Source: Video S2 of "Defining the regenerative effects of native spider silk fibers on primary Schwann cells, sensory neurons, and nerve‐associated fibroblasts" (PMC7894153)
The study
The authors culture primary Schwann cells, nerve-associated fibroblasts and sensory neurons from adult Sprague-Dawley rats on untreated dragline silk of the spider Nephila edulis or on laminin-coated dishes, and compare their shape, proliferation and migration.

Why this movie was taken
It is part of the live imaging of freshly seeded cultures. It most likely shows sciatic nerve fibroblasts on silk; the caption says only "Video S2" and the file is numbered 001, so the Schwann cell movie (Video S1) cannot be fully excluded. Single phase contrast panel, no fluorescent marker. The straight lines are silk fibers, wound crisscross on a metal frame. Coloured dots and lines are manual tracks, one colour per tracked cell. Imaging began one hour after seeding, one picture every 10 min for 22 h; the stamp "t: 11s" in the first frame does not fit this interval. The picture is shifted within the frame by the end, leaving black borders. Scale bar 100 µm.

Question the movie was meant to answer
Do the cells move on the silk fibers, and if so how far, how fast and in what directions?

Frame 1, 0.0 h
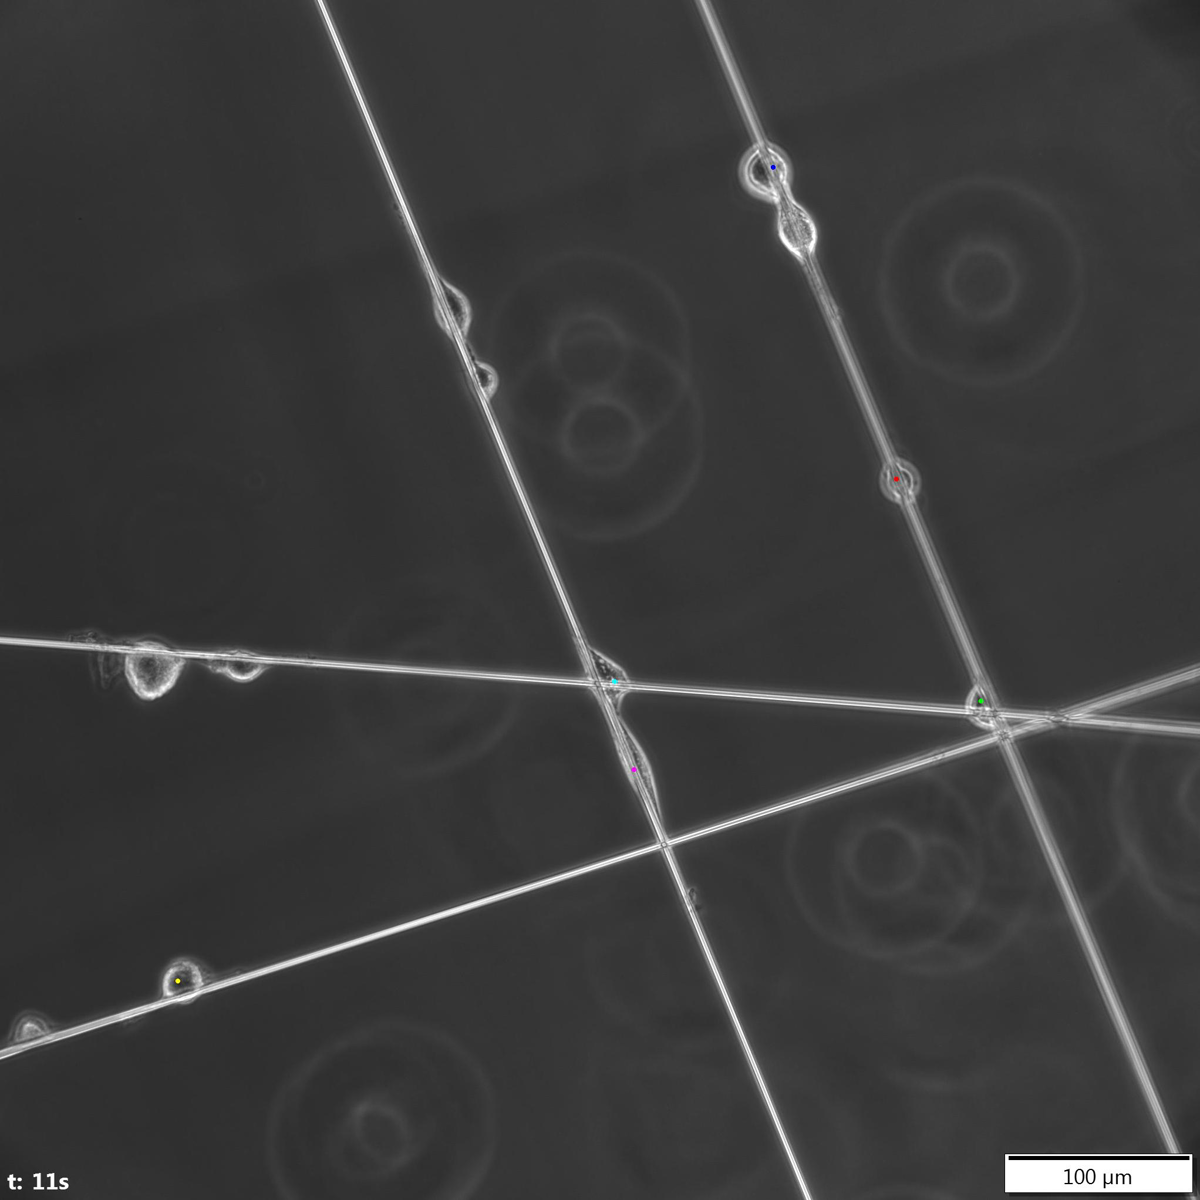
These are probably fibroblasts from adult rat sciatic nerve, though Schwann cells cannot be fully excluded, and they are beginning to attach to dragline silk suspended in medium. Fibroblasts normally spread and crawl by extending actin-driven protrusions, anchoring them through integrin adhesions and pulling the body forward with actomyosin. On a fiber narrower than the cell, protrusion has little choice but to follow the fiber axis, so the silk acts as a nearly one-dimensional track. The silk is uncoated, so the cells probably grip serum proteins adsorbed to it or matrix they secrete themselves. The tracking asks whether that grip is firm enough to hold yet releasable enough to allow travel, and whether cells reverse or change fibers at crossings.

About one hour after seeding, the population is caught between attachment and spreading. Several cells are still compact, phase-bright bodies, including most of the tracked ones, some bulging from one side of the fiber with a small contact area. Others have flattened: a spindle-shaped cell between two fiber crossings already lies along the silk, and the smaller cell in the close-up tapers along its fiber. The blurred rings are probably cells out of focus that missed the silk. Movement cannot be judged from one frame.

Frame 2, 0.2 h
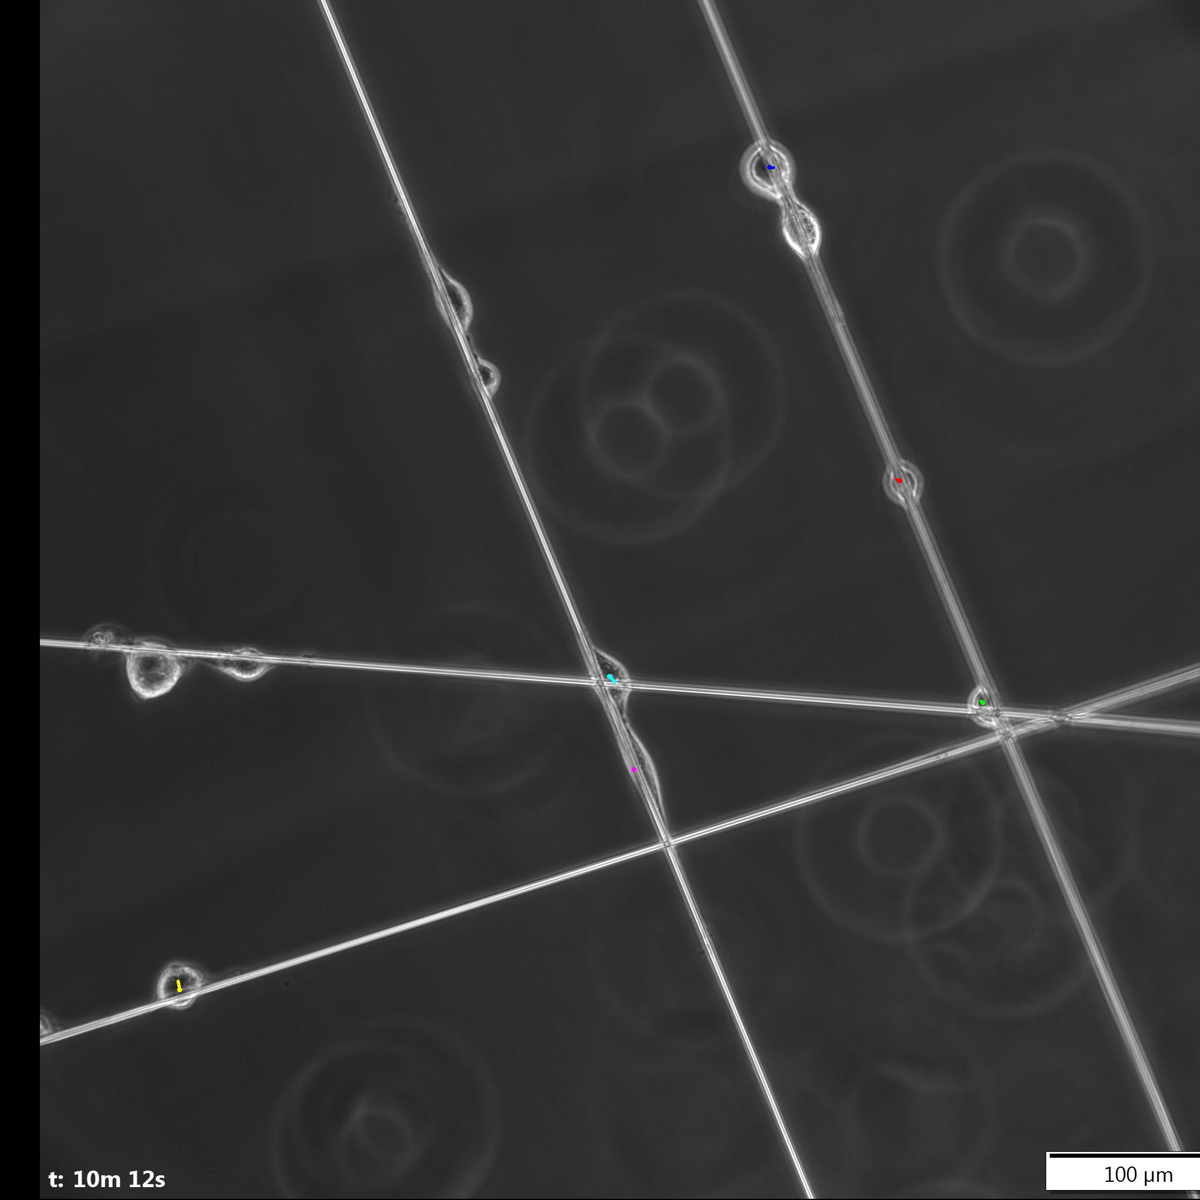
The cells on the silk are still establishing grip rather than travelling. In ten minutes no tracked cell makes a clear advance along its fiber. The rounded cell on the lower fiber shifts its body only a few micrometres, across the fiber rather than along it. It is probably settling or rolling against a small contact as new adhesions form, though tracking error could explain part of this.

The neighbouring attached cells also hold. Beside the large bulging cell, the granular scrap present from the start loses its trailing veil and gathers on the other side of the silk, while the cell's own outline and the tapered contact of the small spindle next to it stay the same. That looks more like a loose fragment caught on the fiber than membrane ruffling by the cell.

Some out-of-focus cells move by roughly 30 to 50 µm, too fast for ordinary fibroblast crawling, so they are probably drifting unattached. The silk-bound cells stay put, so their adhesion already resists this disturbance.

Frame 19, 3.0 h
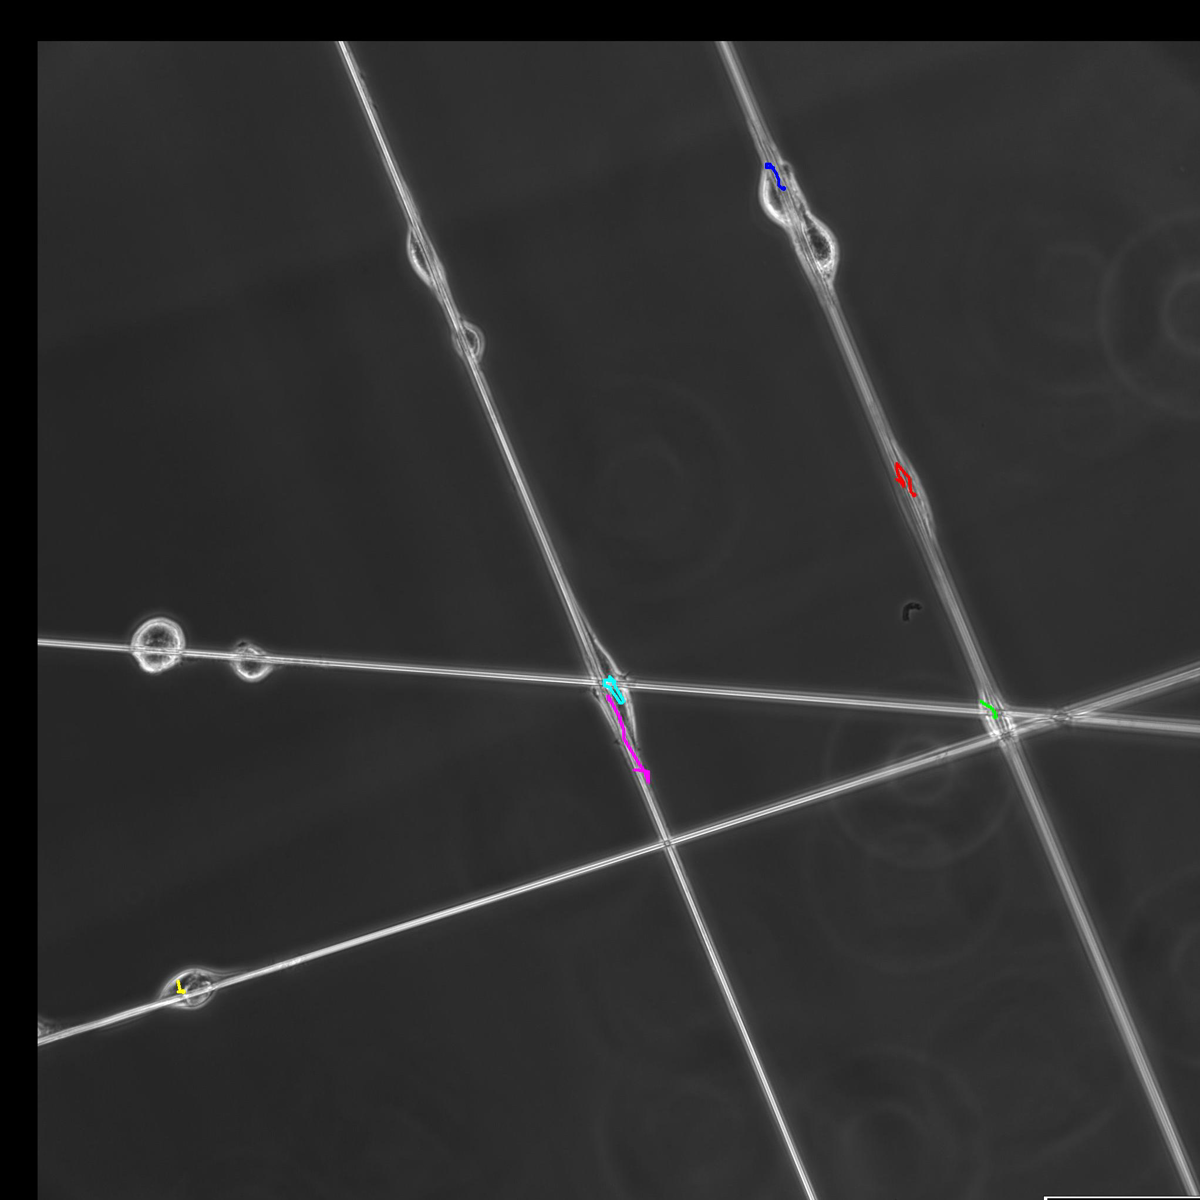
The cells are turning attachment into polarised spreading, and the first have begun to crawl. The rounded tracked cell midway along its fiber flattens into a spindle, and the cell on the lower fiber sends out a taper along the silk. Their tracks show little net travel, probably because adhesions pull evenly at both ends.

Contact comes before the first clear run. The resident of the upper crossing first slides about 15 µm down the fiber and overlaps the end of the spindle by about 1.2 h, then withdraws to its crossing. The spindle follows, covering roughly 50 µm between 1.7 and 2.7 h, so that the two stay in touch at the crossing. The earlier contact may have set its polarity, but one case cannot show it. An untracked pair instead draws together along its fiber and then separates, one cell ending about 30 µm back along the silk, as contact-induced repolarisation would predict.

Spreading is uneven: the large bulging cell becomes a smooth sphere and its small neighbour stays compact, which suggests weak adhesion. The loose granular fragment swings around the large cell and vanishes by about 1.5 h.

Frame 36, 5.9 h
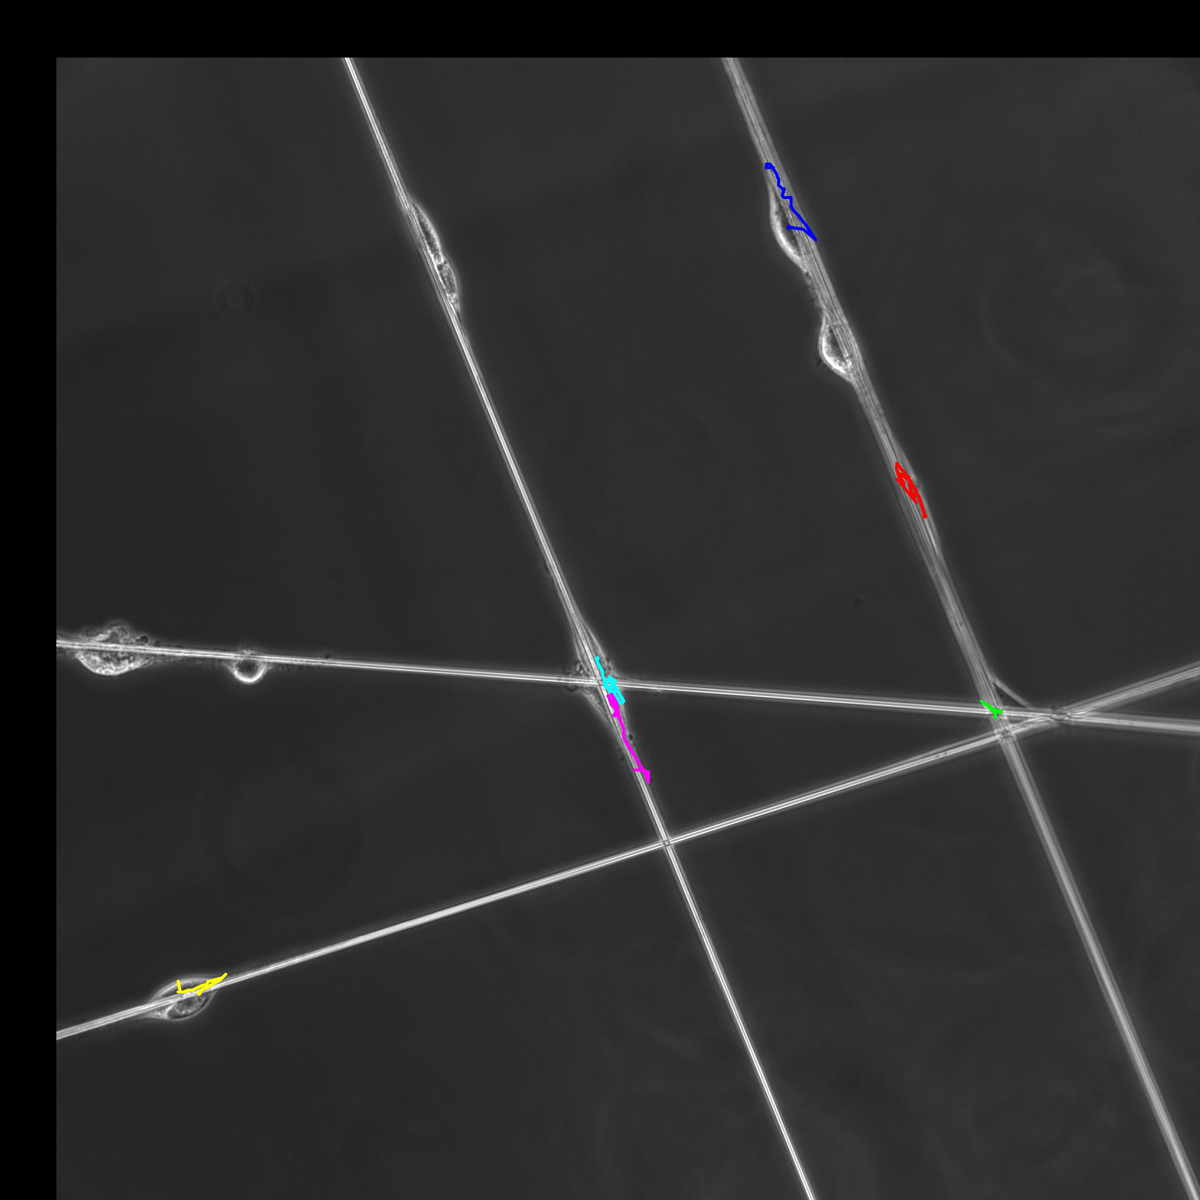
The attached cells now crawl repeatedly along the silk, but their polarity is unstable, so most reverse rather than accumulate distance. The tracked cell on the lower fiber advances until about 5 h, while a small rounded cell or cell fragment hanging from the silk comes up behind it, covering roughly 45 µm from about 3.8 h. The small body closes on the tracked cell's rear at 5.1 h and is gone ten minutes later, so it either lifted off or merged with the cell. The tracked cell then turns back and its long taper switches ends, as expected if front and rear exchange roles; contact could have triggered this. The midway spindle shuttles in place.

The untracked pair on the other long fiber reunites: its lower cell spreads, then moves roughly 45 µm back in about an hour until the two lie end to end. Their separation was therefore not lasting repulsion. Beside the tracked cell on the thicker strand, its neighbour travels about 50 µm while still bulging, its body swinging from side to side, so full flattening is not required for travel.

The large sphere flattens from about 4.9 h and tapers along the fiber; its adhesion was delayed, not simply weak. Cells at crossings remain there. One stretches an edge between two fibers, probably because extra anchorage there balances traction in several directions.

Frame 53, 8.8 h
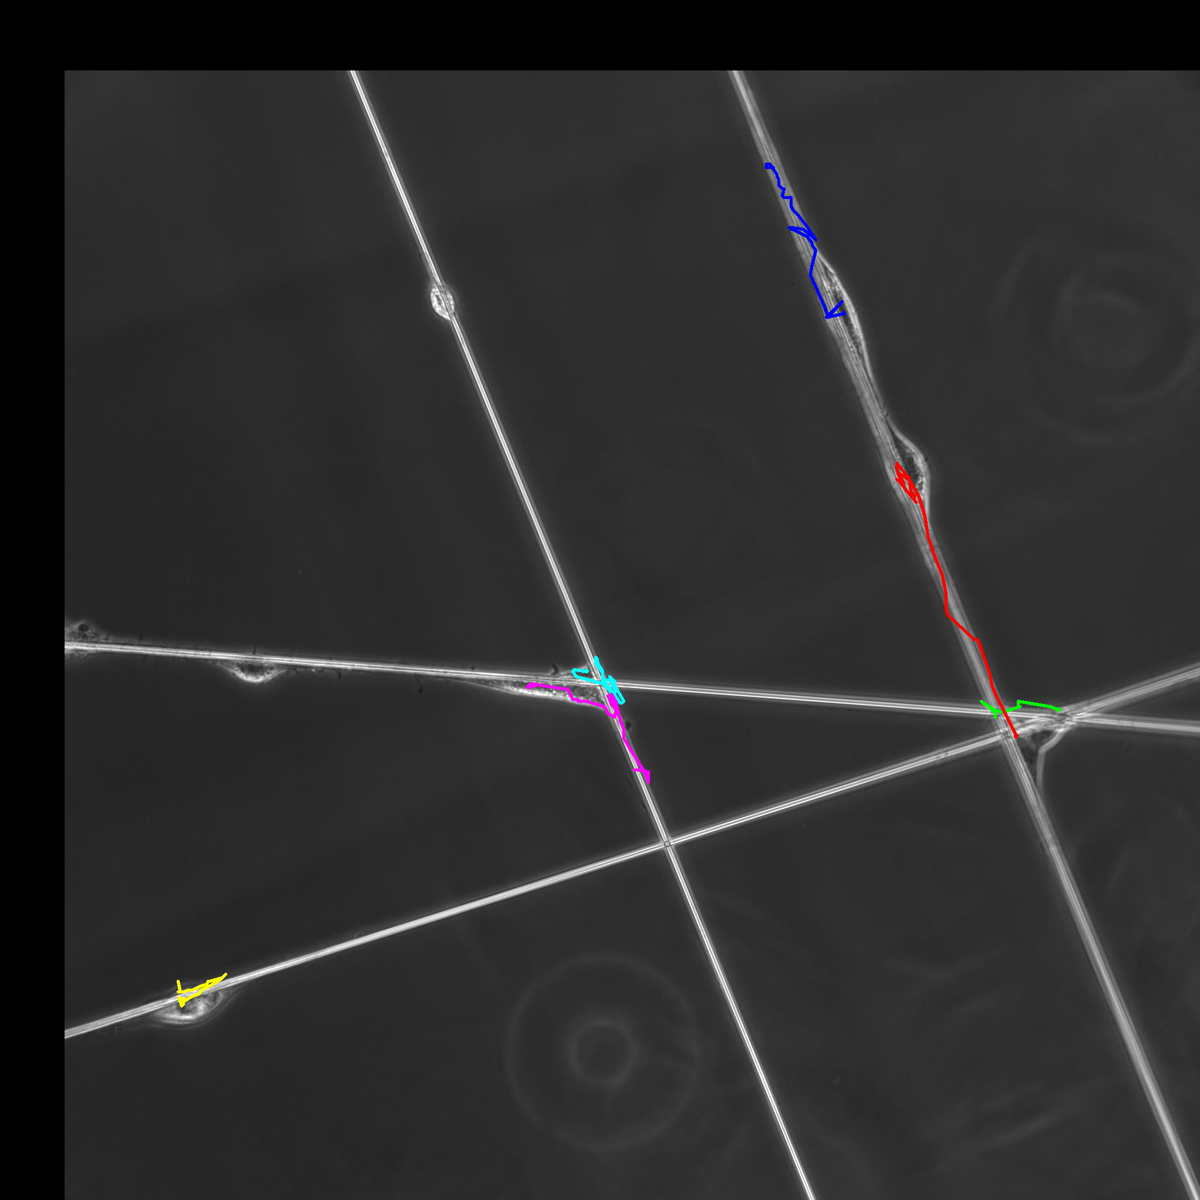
Persistent polarity now emerges in several cells, and some stretched ones let go abruptly. The tracked cell midway along the thick strand stops shuttling and moves about 120 µm to the crossing in under three hours. Its neighbour and the tracked cell behind follow in the same direction, still bulging and swinging around the strand, so they probably have adhesions around its circumference. As the leader arrives, the resident, which already reached toward the adjoining crossing, shifts about 30 µm onto it, perhaps displaced by contact.

At the other busy crossing, a cell changes fibers. From about 6.3 h it spreads a thin sheet across the corner with a concave free edge, and between 7.3 and 7.4 h the sheet snaps off the old fiber and the cell draws onto the new one, where it elongates. Tension built across the corner was probably released when one anchorage failed. Crossings therefore serve as junctions as well as anchors.

The untracked pair runs on together for about 45 µm, then separates; one cell leaves the field. The other stalls, then springs roughly 30 µm back and becomes a ball within ten minutes at about 7.9 h. That speed suggests recoil after lost adhesion, though premitotic rounding remains possible; no division is visible. The lower-fiber cell makes little net progress.

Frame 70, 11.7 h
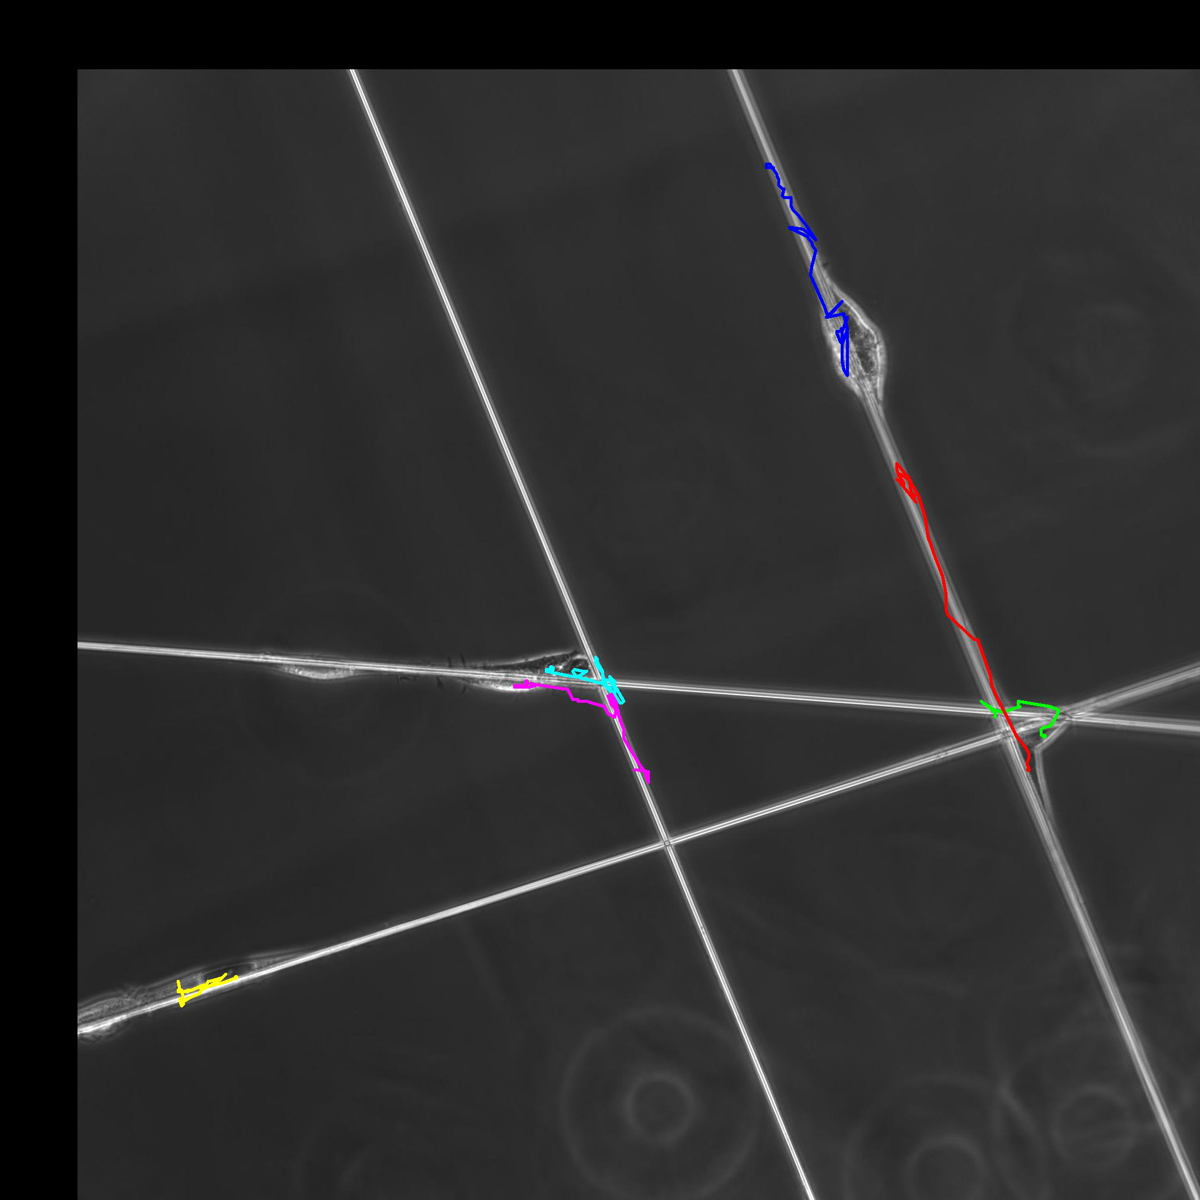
Polarised runs give way to reversal and clustering. On the thick strand, the bulging neighbour stops following the former leader at about 9.3 h, turns back about 70 µm and closes on the tracked cell behind it, mostly after 10.2 h. By 11.7 h the two overlap in one short swelling around the strand. Contact here does not repel them, at least briefly; cell-cell adhesion could hold them together.

At the left crossing, both tracked cells now lie mainly on the same side fiber, with a concave edge spanning the corner, as expected for a sheet under contractile tension. An untracked cell on that fiber flattens, reverses near 10.2 h and then approaches them without pause, covering about 60 µm at over 40 µm/h. The two at the right crossing barely advance, which fits anchorage to several fibers.

The rounded cell disappears between 9.8 and 10.2 h without visible division, so detachment is now likelier than mitosis. The lower-fiber cell instead swings around its fiber and flattens into a long spindle, while what is probably another cell enters beside it.

